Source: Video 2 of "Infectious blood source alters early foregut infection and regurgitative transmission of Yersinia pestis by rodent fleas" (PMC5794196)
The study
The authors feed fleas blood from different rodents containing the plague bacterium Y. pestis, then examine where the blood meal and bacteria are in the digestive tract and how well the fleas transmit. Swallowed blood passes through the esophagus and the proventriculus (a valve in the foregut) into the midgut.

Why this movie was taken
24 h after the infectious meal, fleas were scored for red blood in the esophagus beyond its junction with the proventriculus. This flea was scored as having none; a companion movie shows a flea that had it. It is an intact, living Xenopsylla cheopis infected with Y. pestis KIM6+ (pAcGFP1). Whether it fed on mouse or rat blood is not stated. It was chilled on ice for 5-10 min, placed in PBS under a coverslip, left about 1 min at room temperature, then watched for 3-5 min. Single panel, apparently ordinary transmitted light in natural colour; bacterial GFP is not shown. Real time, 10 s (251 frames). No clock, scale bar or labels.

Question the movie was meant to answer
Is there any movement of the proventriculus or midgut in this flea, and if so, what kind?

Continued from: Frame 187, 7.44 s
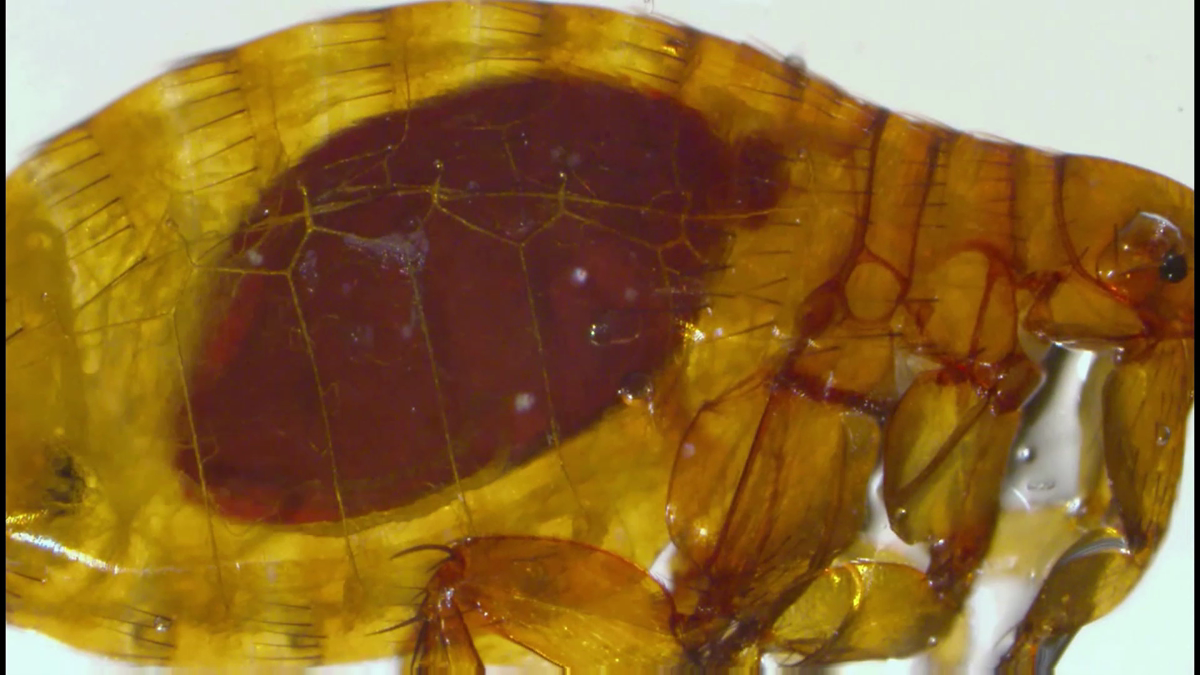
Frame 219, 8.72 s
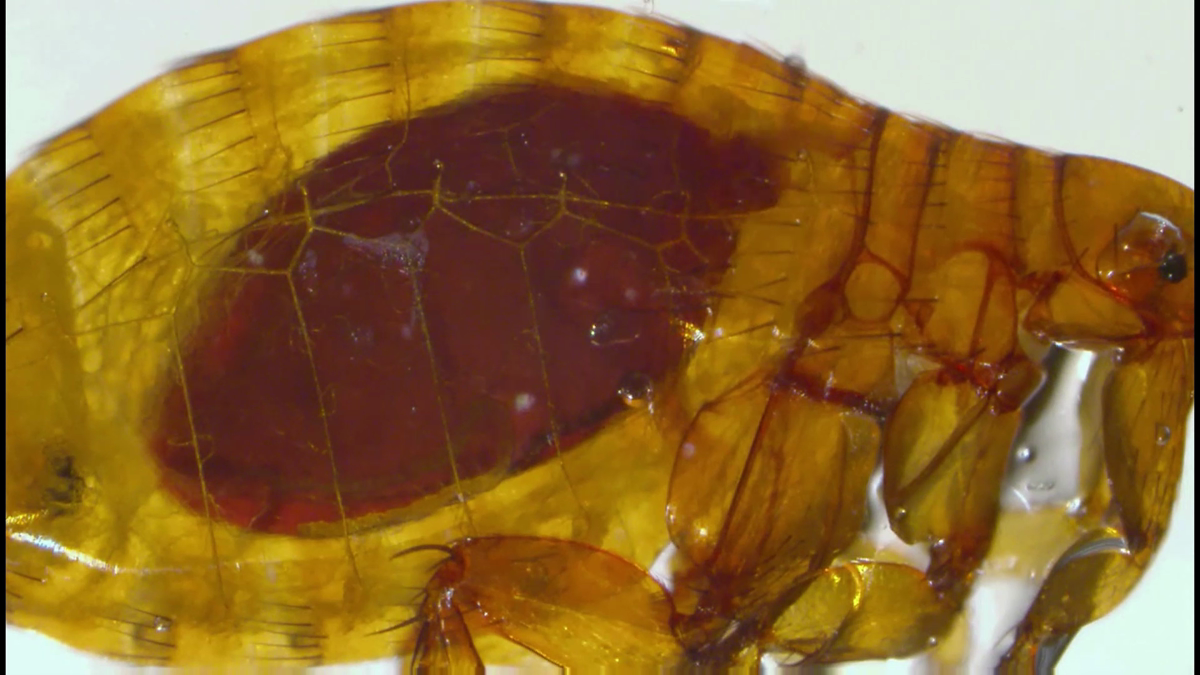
The rear midgut finishes its rebound and settles into a relaxed phase, while the front lobe keeps its own rhythm. The lower rear corner creeps tailward by only about a twenty-fifth of the blood mass's length, almost all before about 8.08 s, then holds nearly still. The upper wall sinks slightly along much of its length, so the sac becomes a little longer and slimmer as blood settles into the slack rear and the muscle probably returns to resting length.

No distinct peristaltic ring follows. An indentation was clear by 1.28 s after the first forward squeeze, but about 1.7 s after this one there is only diffuse flattening, which could be early contraction or simple redistribution. A squeeze therefore does not reliably trigger a wave at a fixed delay, and the roughly 3 s wave interval I suggested is not a steady rhythm.

The lobe forms knobs near 7.44, 7.88, 8.28 and 8.72 s, with faint cones between, so its beat needs no body contraction. No red column enters the thorax.

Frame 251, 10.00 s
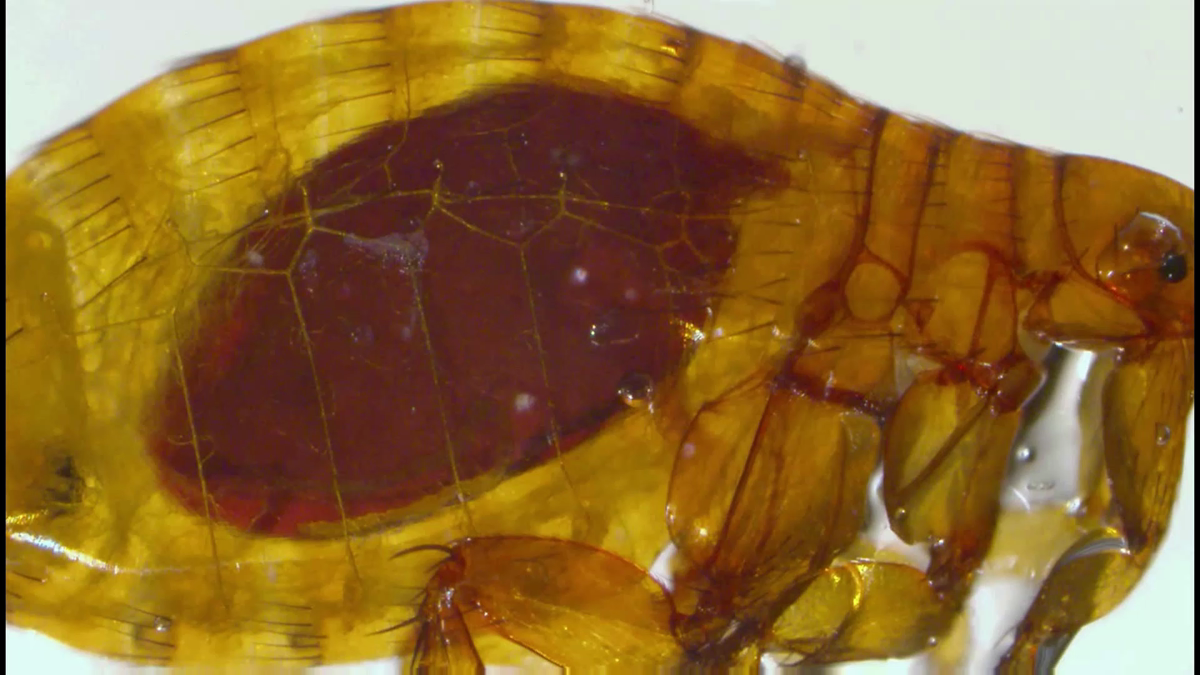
The midgut body stays relaxed while its front lobe keeps pulsing. For nearly 1.3 s the blood mass holds an almost smooth oval, its rear wall hardly moves, and no notch travels along it. The flattening at 8.72 s has not become a ring, so it was more likely blood redistribution than an early contraction.

The lobe's beat is unbroken. Its knob shrinks behind a pinched neck until it is a cone by about 9.08 s, refills to a single knob lasting from about 9.16 to 9.4 s, is a cone at 9.56 s, a knob again by 9.64-9.84 s and a cone at 10.00 s. The fillings come about 0.46 s apart, as they did while waves and squeezes passed behind the lobe. So regular a beat, indifferent to what the body of the midgut does, is what a local pacemaker would give.

No red column enters the thorax. This gut is therefore active, with slow rings that can run in either direction, an occasional broad rear squeeze and steady front pulsing that move blood without visible reflux, probably because the unresolved valve still holds.

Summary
The midgut stores and digests blood in a muscular sac behind the proventriculus. Visceral muscle repeatedly reshaped this blood mass, while the body wall and main tracheae stayed still.

From about 1.2 s two peristaltic rings ran toward each other, one tailward from the valve end and one headward from the tail, each at roughly 0.35-0.4 of the blood mass's length per second. They met at about 2.2 s, two-fifths of the way from the tail, and both vanished by about 2.4 s. A second tailward ring began at about 4.08 s, met no opposing ring, reached the tail and left a small nipple by 5.88 s that smoothed out by 6.28 s. All the rings leaked, with the segments behind them refilling, so they probably mixed the meal more than they emptied it.

A broad rear squeeze pushed blood headward at 6.72-7.08 s, then rebounded until about 8.08 s. The opening frames show a waist like that of two rings meeting; after a jump, 0.08 s shows a similar squeeze already relaxing. Frames are probably missing at 0.08 s and at 5.44 s. The midgut body rested at about 2.5-3.8 s and after 8 s.

The front lobe alternated between cone and necked knob about every 0.455 s throughout, even during these rests. No red column entered the thorax. The valve probably held, but it was not resolved.

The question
Yes, there is movement, but the movie answers only partly. The midgut clearly moves in three ways: intermittent tailward peristalsis (1.28-2.2 s and 4.08-5.88 s; see 1.64 and 4.64 s), a headward ring from the tail (1.2-2.2 s; see 1.64, 1.84 and 2.04 s) and a broad headward squeeze with rebound (6.72-7.44 s; see 6.88 s).

At the midgut-proventriculus junction, the front lobe pulses about 2.2 times per second (knob at 4.64 and 6.88 s, cone at 1.64 and 10.00 s), its neck pinching about 0.05 s before the rest shrinks toward the valve. This could be proventricular pulsing, contraction of the front midgut, or both. The valve's spines and walls are not visible, so its opening and closing cannot be judged. No reflux was seen in these 10 s.

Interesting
1. The front lobe keeps its beat, varying by only about 0.02 s, while the midgut body contracts or rests, which could mean a separate local pacemaker. I am sure of the two timescales, but not of the source. Recordings with the valve resolved, then isolated guts cut between lobe and midgut, would test this.

2. Rings from the two ends met and cancelled. This suggests at least two sites that can start a wave and muscle that is refractory behind each. The collision is clear; refractoriness is a guess. Calcium imaging of gut muscle, or pacing one end of an isolated gut at different delays, would test it. The headward ring and squeeze may be what load the valve, so they could matter for reflux in fleas whose valve cannot close. Timing reflux against each pattern in fleas with and without esophageal blood would test that.

3. The second tailward ring reached the tail, yet no blood visibly passed toward the hindgut. Contractions may churn the meal, perhaps also dispersing or packing bacteria. I am moderately sure of the churning and unsure about the bacteria. Tracer beads and GFP imaging, with uninfected controls and full rewarming, would test both.

